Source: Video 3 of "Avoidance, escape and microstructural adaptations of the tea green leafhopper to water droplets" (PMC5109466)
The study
The authors spray simulated rain on tea leaves carrying nymphs or adults of the tea green leafhopper, Empoasca onukii, and record their behaviour. They also examine the feet (pretarsi) and abdomen by electron microscopy and measure how these surfaces interact with water, with and without brochosomes, the tiny protein particles that leafhoppers spread on their bodies.

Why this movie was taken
It is part of the behaviour tests on nymphs. It shows one live, wingless nymph with water on a tea leaf, in a single colour close-up view, with no stain or marker. The matching figure shows a 5th instar on the abaxial (lower) leaf surface; the text cites the movie while discussing 2nd-3rd instars, so the exact stage is unsure. In the tests, nymphs were sprayed by hand for up to 1 min, then those still on the leaf were watched for 2 min more. The methods give 50 frames per second for the behaviour recordings, but whether this file plays at that rate is unsure. No clock or scale bar is printed.

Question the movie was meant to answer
How does a nymph behave when its body is in contact with water on a leaf, and how do its body parts and the water interact over time?

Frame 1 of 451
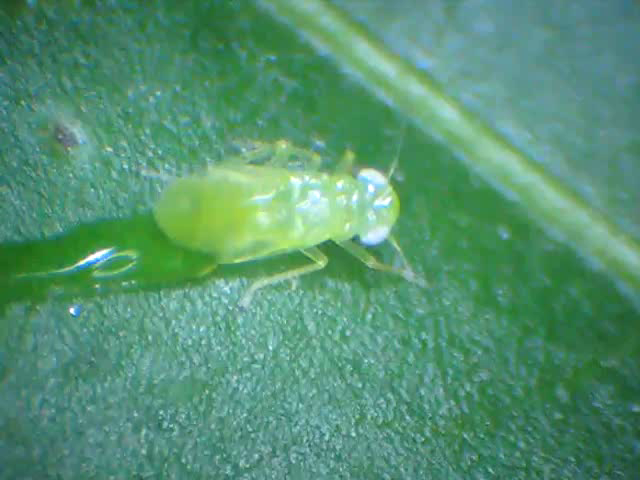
A wingless tea green leafhopper nymph is standing on a tea leaf beside a raised vein, with its abdomen apparently tilted up over a pool of water. Leafhoppers feed by pushing needle-like stylets into leaf tissue, so staying on the leaf through rain matters. The legs provide that hold: each ends in a pretarsus, whose claws and soft pad grip the leaf cuticle. A water film under the feet could weaken this grip, while a wetted body can be held by capillary force, because surface tension acts strongly on so small an insect. Most leafhoppers coat themselves with brochosomes, secreted by the Malpighian tubules, as nymphs and as adults, but some do so only after the final moult (PMC10531587); whether this nymph is coated cannot be seen at this magnification. The movie tests whether water traps, dislodges or merely touches the animal, and how it responds.

For now the nymph is upright, with its near-side legs spread onto the leaf and its antennae extended forward. The abdomen looks short, rounded and out of focus, as expected if it is held above the leaf. The water lies behind and beneath it and tapers along its near flank as a low, smooth tongue around the near-side hind leg, so it wets the leaf and probably the leg. The head and upper thorax appear uncovered. One frame cannot show whether the nymph is struggling, resting or feeding.

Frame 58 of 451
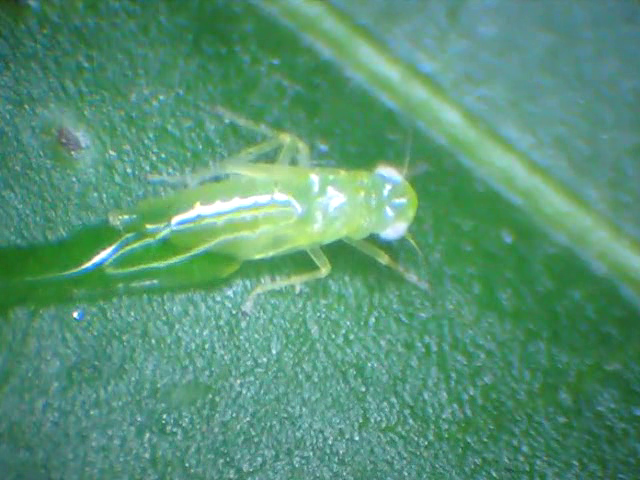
The nymph lowers its raised abdomen into the water, and a meniscus joins its rear and near flank to the pool. The abdomen levels between about frames 11 and 29, and the tip and flank meet the water at about frames 24 to 25. A scalloped glint already lies along the back before that contact, so part of the shine is glossy cuticle. Once contact is made, the reflection runs smoothly from the pool onto the abdomen, as expected where water drapes over the rear and near flank. It later becomes scalloped again toward the thorax, so how far forward the film reaches is unclear, and so is how wettable the cuticle is.

The near-side feet stay planted while the head and thorax edge forward. A far-side leg swings out and returns, and later a far-side leg extends backward. The nymph may be pulling against capillary adhesion or repositioning for purchase, but it is not yet free.

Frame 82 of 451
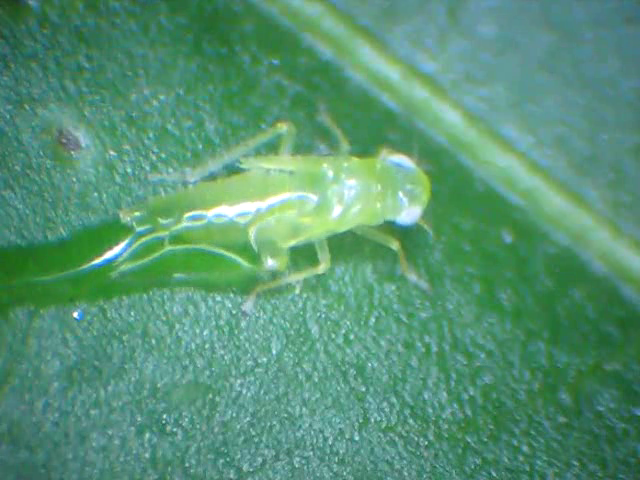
The nymph begins to work itself out of the water, and the film yields first at the base of the near-side hind leg. Around frames 62 to 66 the water's edge pulls back abruptly from the flank, and the knee of that leg, previously a smooth submerged bulge, emerges. It then changes little until the knee stands clearer by frame 82. Such a sudden release suggests that the contact line was pinned on the leg and slipped once the leg or body pulled hard enough. The curved ridge running back from the knee is probably water draped over the still-wet tibia.

The near-side front and middle feet remain gripped while the body creeps forward over them. Between frames 70 and 74 a far-side leg swings forward and takes a new position beside the thorax. This looks like stepping for leverage rather than undirected struggling. The abdomen stays tethered to the pool. The glint along its back is split into segment-sized pieces, but glossy segment ridges could do this without any change in a film.

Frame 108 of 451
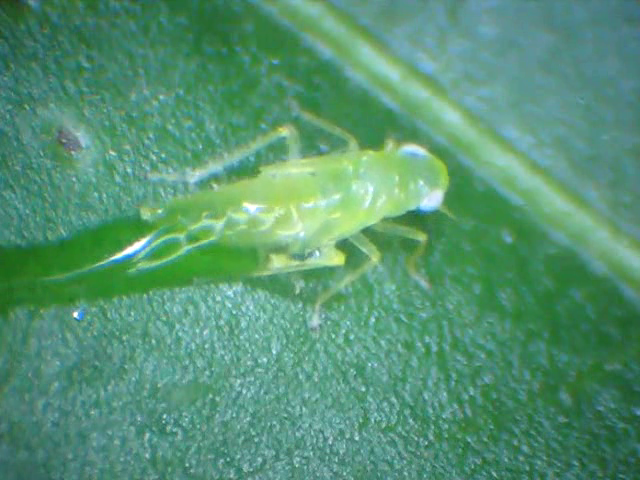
The nymph frees more of its near-side hind leg and begins walking out of the water. Between frames 82 and 86, the hind knee swings sharply forward beside the thorax, while the tibia folds back toward the pool. A glistening spot then appears between femur and tibia, probably water held by capillarity in the narrow joint angle, although a trapped bubble is possible. A ridge persists along the abdomen after the leg moves, so it was probably at least partly a meniscus on the flank, not just water draped over the tibia as I suggested.

The near-side middle leg swings forward around frames 97 to 100 and is planted by about frame 102, while the front foot stays fixed. The body advances as the far-side middle leg slants farther back, consistent with pushing, and the head and thorax turn toward the far side. As the body turns, the long reflection on the back breaks into a lattice; the changed tilt could do this alone, so it does not show that water is leaving the segments. The rear abdomen remains tethered, but capillary adhesion is not preventing coordinated stepping.

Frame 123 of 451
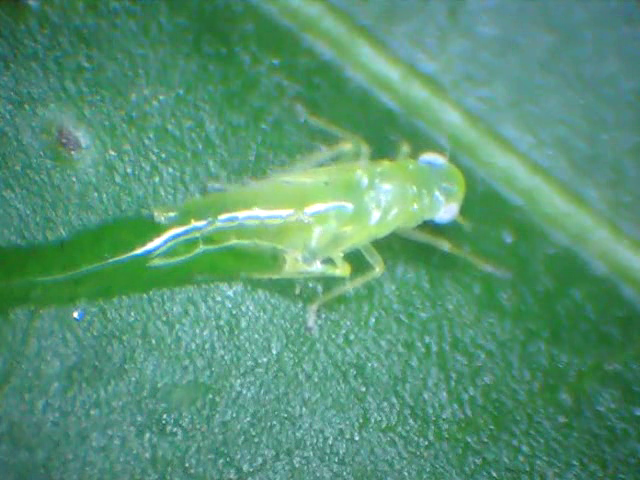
The nymph takes another step away from the pool while its rear abdomen stays tethered. Its near-side front leg swings forward between frames 111 and 113 and is extended ahead of the head by frame 115, probably planted there. The middle feet on both sides hold their positions as the body edges forward and the head turns slightly toward the near side. After a pause, the far-side hind leg moves between frames 118 and 123, its knee coming forward and its tibia folding in beside the abdomen. This sequence supports coordinated stepping from a maintained foothold, not flailing.

As the head and thorax turn back, the broken lattice on the back rejoins into a nearly continuous reflection that reaches the thorax. That fits a change of body tilt rather than water leaving and returning, so the extent of any film on the back stays unknown. The bright spot in the near-side hind leg's joint angle fades early in the step, so that trapped water or bubble probably shifted, although the knee region remains glossy and wet.

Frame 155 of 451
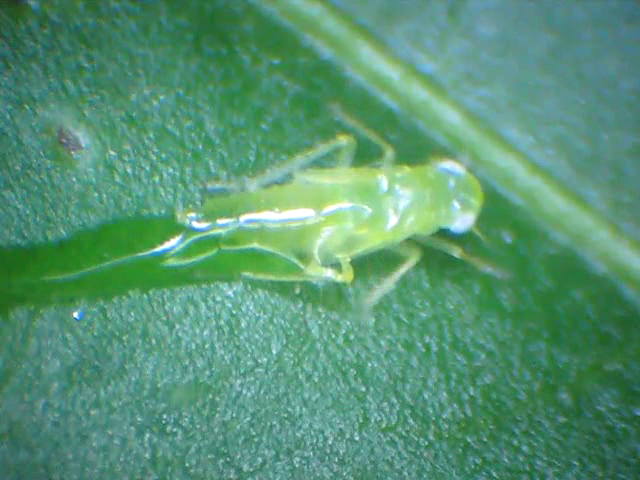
The nymph keeps walking out of the water, slowly dragging its abdomen forward while the pool still clings to its rear. The far-side front leg, visible beside the eye through frame 135, leaves that place at frame 136 and was probably swung forward toward the vein. The far-side middle leg then swings forward, blurred at frame 144 and extended again by about frame 146. At frame 155 the near-side middle leg is in mid-step, while the near-side front foot has held its place throughout. Moving the middle legs at different times probably keeps enough feet gripping to resist the backward pull of surface tension. The grip is not perfect: before its step, around frames 129 to 137, the tip of the near-side middle foot shifts back by roughly 3% of body length, so it may slip under load or re-seat itself.

Between frames 139 and 144, the reflection along the back breaks near the abdomen tip, leaving a rounded glint there, so the film connecting back and pool is probably narrowing or slipping locally. Water still bridges the near-side flank and the trailing hind tibia, and the back stays glossy. The near-side hind knee barely advances as the body moves past it, so that leg may be bracing, or capillarity may be holding its tibia.

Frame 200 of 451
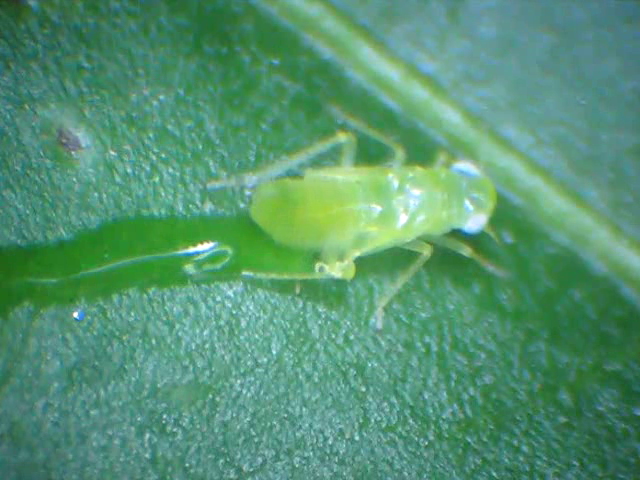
The nymph frees most of its abdomen from the pool and raises it, while its feet stay planted. It first sets down the near-side middle foot by about frame 159 and creeps slightly forward with its rear still tethered. Between frames 178 and 184 the water slides off the abdomen tip and its link to the pool closes, while the abdomen is still nearly full length seen from above. The meniscus then runs forward along the near flank and shrinks to a bridge between flank and hind knee. As the abdomen visibly foreshortens from about frame 189, this bridge is drawn out and lets go between frames 193 and 196, leaving a small glistening ring, a trapped drop or bubble, at the knee. By frame 200 the abdomen is rounded and blurred, probably tilted up off the leaf. A slight early lift would not show from above, so lifting may have peeled the contact line away from the tip, or the film may have slipped first and let the abdomen rise.

The abdomen emerges without visible drops, so it sheds this water readily, consistent with brochosomes but not proof of them. The near-side hind leg remains at the water's edge.

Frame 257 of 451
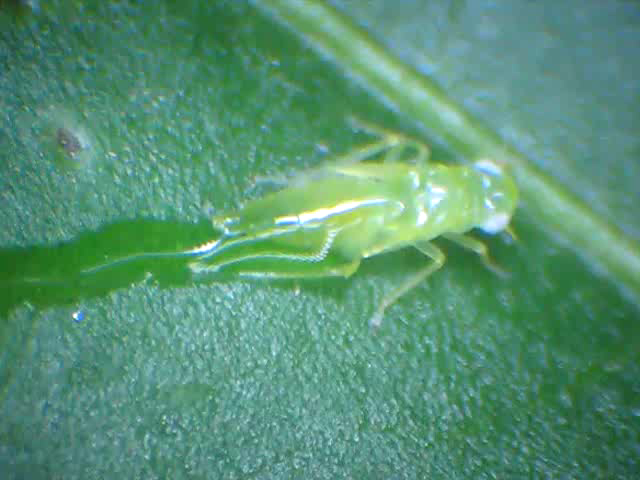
The nymph's escape proves temporary: it lifts its abdomen further, then lowers it back into the water. The abdomen is most foreshortened around frames 219 to 229. It levels by frame 238, as water bridges the gap between the near-side flank and hind knee; the tip rejoins the pool by about frame 242, and by frame 247 the abdomen lies beside a bright, scalloped waterline. This repeats the lowering near the start, so lifting and re-wetting may be a cycle. The flank touches before the tip, so capillarity may help pull the abdomen down once that bridge forms, although muscles could be lowering it.

Through this, the near-side front and middle feet stay planted while the body creeps forward. The far-side hind knee swings forward between frames 238 and 257. The near-side hind tibia remains in the water's edge, probably still held there.

The long glint returns with the level posture, and is there before the tip touches the pool, so again it is partly glossy cuticle and does not by itself prove that a film covers the back.

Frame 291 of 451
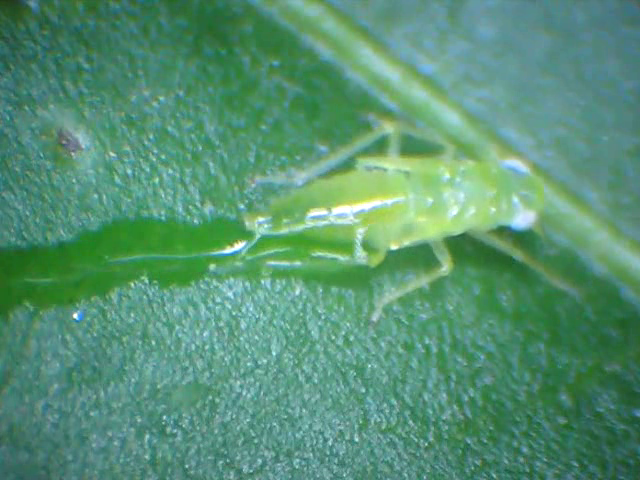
The nymph takes another forward step while water still links its near-side flank to the hind leg. The near-side front foot stays planted until at least frame 274, then swings well ahead and extends by frame 285, while the middle foot keeps its place. On the far side, the hind foot stays nearly fixed as its tibia slants farther back from the advancing knee, so this leg probably helps push the body forward.

The water bridge retreats and refills instead of releasing cleanly. Its front edge draws back to open a clear gap behind the near-side hind knee by frames 274 to 280, climbs the flank at 285, and retreats partly by 291. Small changes in body tilt or in the gap between leg and flank probably make it slide. That hind knee now advances with the body, its tibia still in the water, so I would soften my suggestion that capillarity holds it fast: it resists movement but can slip. The abdomen tip also moves forward with water still attached.

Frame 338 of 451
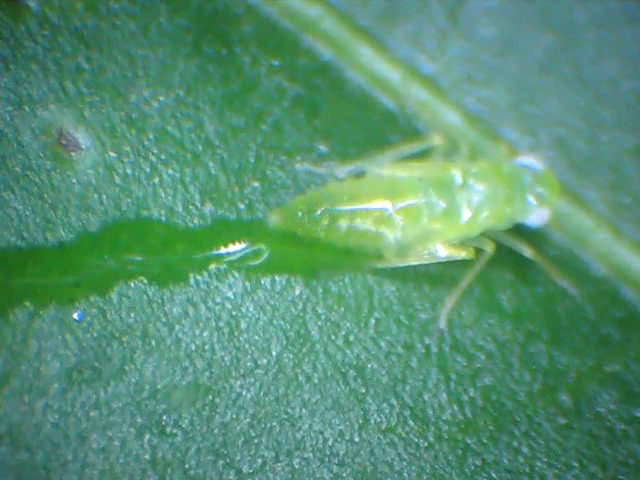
The nymph frees its rear from the pool a second time, after first pulling its near-side hind leg clear. Between frames 299 and 307 that leg swings forward and folds along the flank, with water still glinting between femur and tibia. The strong water bridge behind its knee collapses, so moving the leg probably removed one support for the meniscus. The far-side hind knee follows by frame 315, and the near-side middle foot steps forward by 330, while the front foot stays planted.

The meniscus at the abdomen tip outlasts these steps, then lets go between frames 330 and 338. The tip stands out cleanly and the pool surface behind it rounds off, as expected when surface tension closes a broken bridge. The abdomen is hardly foreshortened, so forward pull, perhaps with a slight lift, may be enough; the steep raise seen earlier may not be essential. The back's glint narrows but persists and fine segment ridges appear, consistent with film loss from glossy cuticle. Water may remain beneath the body.

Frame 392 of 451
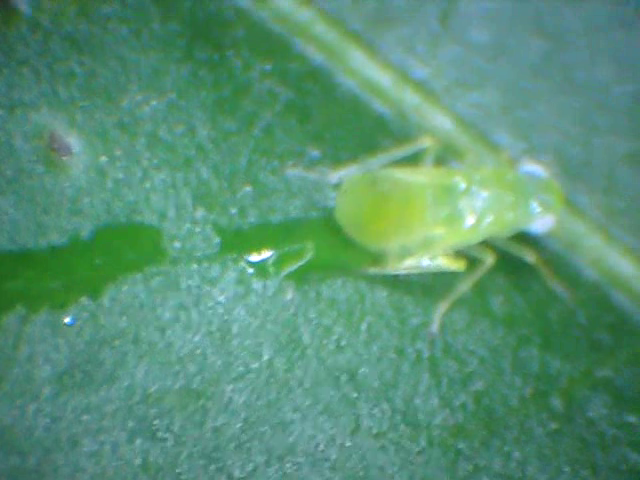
The nymph now raises its abdomen clear of the leaf, while its visible feet stay planted and its head and thorax edge forward only about 4% of body length. The rise shows from about frame 340, with clear foreshortening by frame 347, then slows and is nearly steady from about frame 380. This is the third time the raised posture has been seen. Since it follows so soon after the tip came free, I would soften my last note: that release may have been the first part of this lift, not forward pull alone. Holding the abdomen up probably keeps it from being wetted again. The back's long glint vanishes as it tilts, as expected if much of that glint was glossy cuticle.

Behind the nymph, the water strip necks from about frame 347 and opens around frames 372 to 374, and its two ends draw apart to about a fifth of a body length by frame 390. Surface tension on this leaf is probably pulling the stretched film into separate patches, perhaps helped by water drawn toward the body. A thin, fading strand still runs along the near-side margin of the gap, so the nymph is nearly, but perhaps not wholly, cut off from the larger pool. A remnant still meets its near-side hind leg and probably its underside.

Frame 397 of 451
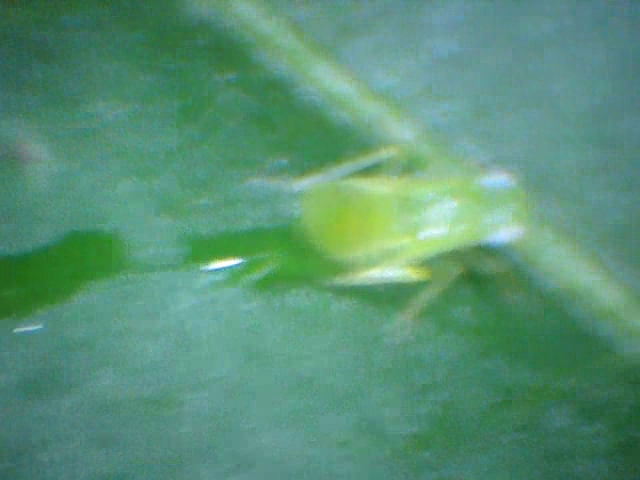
The nymph holds its raised posture, with no visible step, drop of the abdomen or new contact with the pool. The smear and displacement at frames 396 to 397 are shared by the insect, vein, leaf blemish and water patches, so the leaf or camera moved, and this is not the nymph walking or jumping. If the leaf itself was jolted, the nymph's feet kept their hold and it showed no immediate startle response, but the blur would hide small leg movements.

The rounded, foreshortened abdomen stays above the leaf, probably through sustained muscle effort, and the near-side hind leg still lies at the edge of the remnant water. The rough gap between the two water patches persists, with at most a thin strand across it. It no longer widens measurably, which suggests that the facing ends are pinned on the leaf surface, at least over this short interval.

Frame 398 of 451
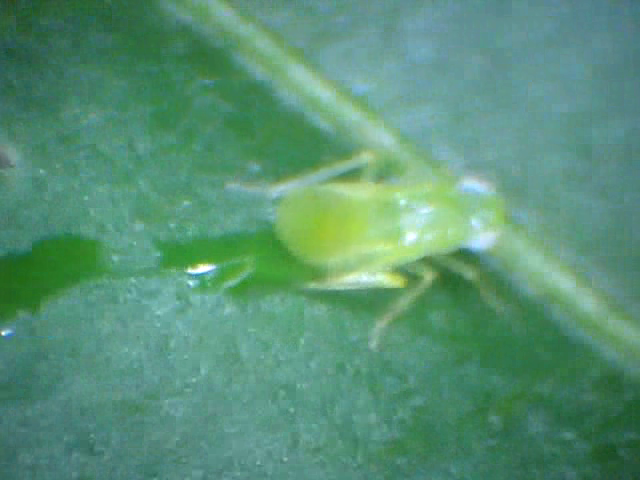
The nymph keeps its foothold and its raised abdomen through the jolt, with no step or new wetting in this single-frame interval. The insect, vein, leaf blemish and water again shift together, so this is still movement of the leaf or camera. As the smear clears, the near-side front and middle legs can be seen extended onto the leaf, which supports my last note that the feet had not let go.

The abdomen remains rounded and softer than the nearby leaf texture, as expected if it is held above the plane of focus. The near-side hind leg still lies along the edge of the remnant water, and that patch remains separate from the larger pool. The glints on the thorax sharpen into small spots, but these could be tiny droplets or glossy cuticle, so they do not show whether water remains there.

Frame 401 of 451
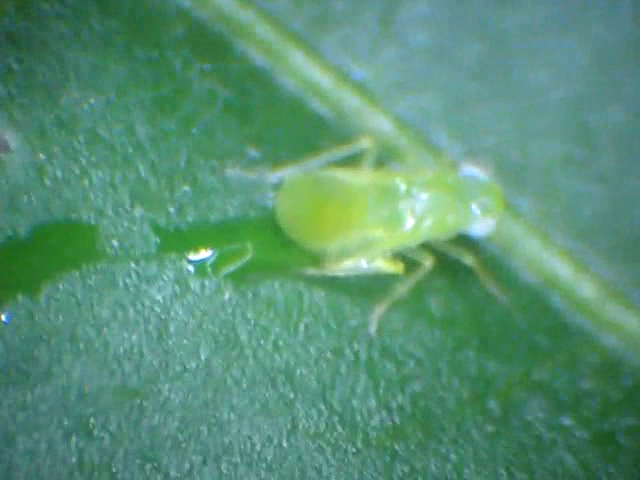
The nymph keeps its abdomen raised and its visible feet planted, with no step or renewed contact with the pool over these three frames. Insect, vein and water again shift together, so the small displacement still belongs to the leaf or camera. That the posture outlasts the jolt fits active muscular support rather than a passing reflex, although the interval is too short to show how long it can be held.

As the picture sharpens, the leaf's fine surface relief shows around the nymph but is smoothed over within the water patches, as expected where a film fills the relief. The rough gap between the patches therefore looks largely drained, but a thin line still runs along its lower margin, so a very narrow strand of water may remain. The near-side hind leg still lies along the remnant's edge, so that contact has not been released.

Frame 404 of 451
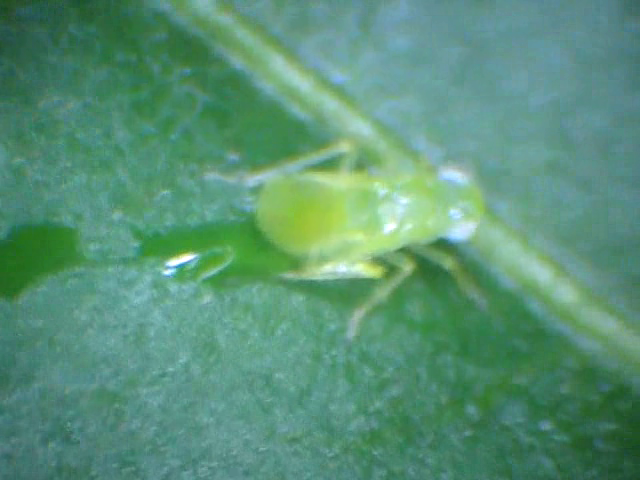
The nymph holds its stance, with the abdomen still raised and no step, lowering or fresh contact with the pool. Insect, vein and water again shift together, so the leaf or camera is moving once more, and the near-side front and middle feet keep their places relative to the vein. The legs therefore still hold if the leaf itself is being moved, though three frames cannot test how strong that grip is.

The remnant water also keeps its outline, with its edge against the near-side hind leg and the rough gap separating it from the larger pool, as expected if its contact line is pinned. Only the glint behind the nymph lengthens into a streak while the thoracic glints stay compact. A slight tilt of the curved water surface relative to the light could do this, so it is not evidence that water is flowing. The thin line below the gap remains faint, leaving a narrow connecting strand possible.

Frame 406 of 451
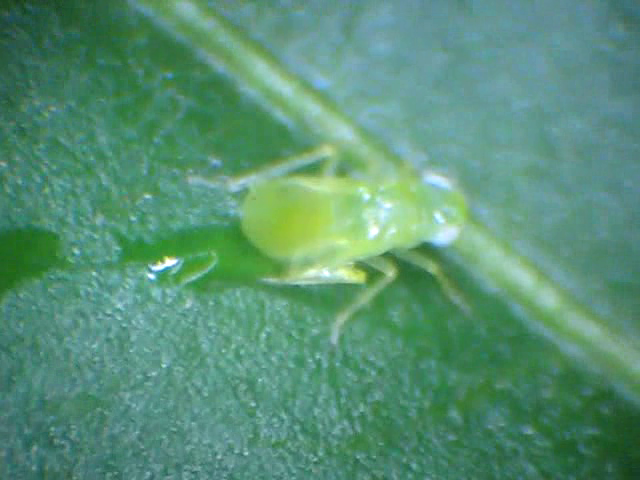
The nymph still holds its abdomen up and its feet in place, with no step, lowering or new wetting over these two frames. Vein, insect and water shift together again, so the leaf or camera is still moving, and the near-side front and middle legs keep their angles and their positions relative to the vein. The pebbled leaf surface comes into crisp focus while the rounded abdomen stays soft, which fits an abdomen held above the leaf plane, probably by sustained muscle effort.

The remnant water still meets the near-side hind leg and probably reaches beneath the body, so the nymph is only partly free of it. Its rear end stays in place, but its far-side margin, facing away from that leg, may just be starting to draw in. The streaked glint behind the nymph becomes compact again as the leaf sharpens. I would therefore add motion or focus blur to the surface tilt I suggested last time; neither requires the water to flow. A narrow strand between the two patches remains possible.

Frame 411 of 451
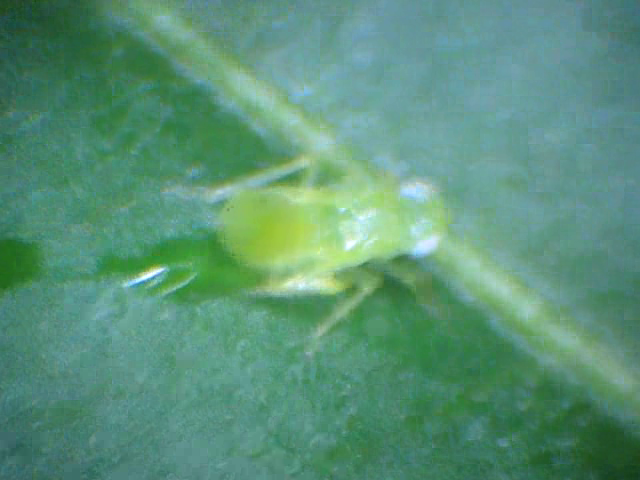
The nymph stays put with its abdomen raised, showing no step, lowering or new wetting through frame 410. Nymph, vein and water then shift together, mainly at frame 411, as the leaf or camera moves again. The near-side front leg nearly disappears in that smear, so its foothold cannot be checked there, but the middle leg keeps its angle and the body keeps its place against the vein.

The remnant water still meets the near-side hind leg and remains apart from the larger pool, but it is changing shape. While the picture is steady, from frames 406 to 410, its far-side margin slips a little toward the near side near its rear end, whereas the rear end itself stays put. Part of the contact line is thus pinned and part is sliding, probably as surface tension rounds up the small patch or water drains toward the body. Its glint smears along the direction of the shared movement at frame 411, which there favours motion blur over the surface tilt I suggested earlier.

A yellow-green mass shows through the translucent wall of the abdomen. This is probably gut contents or fat body, since it keeps its place within the abdomen and does not behave like water on the surface.

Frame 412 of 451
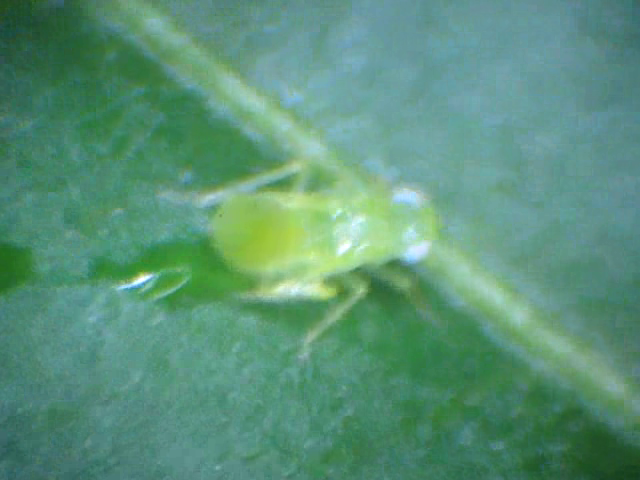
The nymph holds its stance through the jolt, with its abdomen still raised and no step, lowering or new wetting in this single-frame interval. Insect, vein and water patches shift together, so the leaf or camera is still moving. As the smear eases, the near-side front leg shows again, extended forward beside the vein. That fills the gap in my last note: its disappearance was probably blur, and the leg probably kept its foothold, although the foot itself is not resolved.

The remnant water still lies against the near-side hind leg, and the gap to the larger pool is essentially unchanged, as expected if the facing ends stay pinned. The remnant's far-side margin lies farther in than when the picture was last sharp, so the patch has narrowed near its rear end, although blur hides how much of this belongs to the latest frame. Its glint tightens into a short streak beside a thin, closed loop, which again favours motion blur as the cause of the streak. The loop could outline a small bubble or simply be a reflection from the curved surface.

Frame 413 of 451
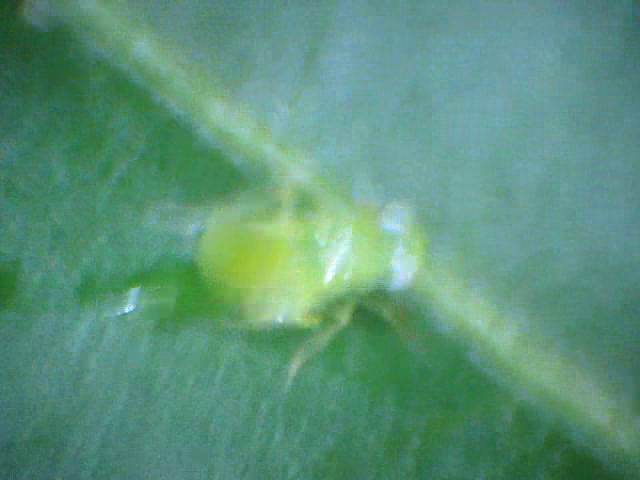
The nymph shows no step, lowering of its abdomen or new wetting in this single-frame interval; a new jolt of the leaf or camera carries nymph, vein and water in the same general direction. Its abdomen stays rounded, with the yellow-green internal mass in the same place, so the raised posture probably continues under muscle tension. The near-side middle leg keeps its slant and its foot moves with the body, consistent with a maintained foothold. The far-side hind leg almost vanishes, but it lies across the direction of the smear, so blur is more likely than a leg movement.

The remnant water still reaches the nymph's rear and remains apart from the larger pool, although contact with the near-side hind leg is too blurred to check. The glints on both water and thorax slant along the new smear, again giving no evidence of flow, and the closed loop is too blurred to tell bubble from reflection.

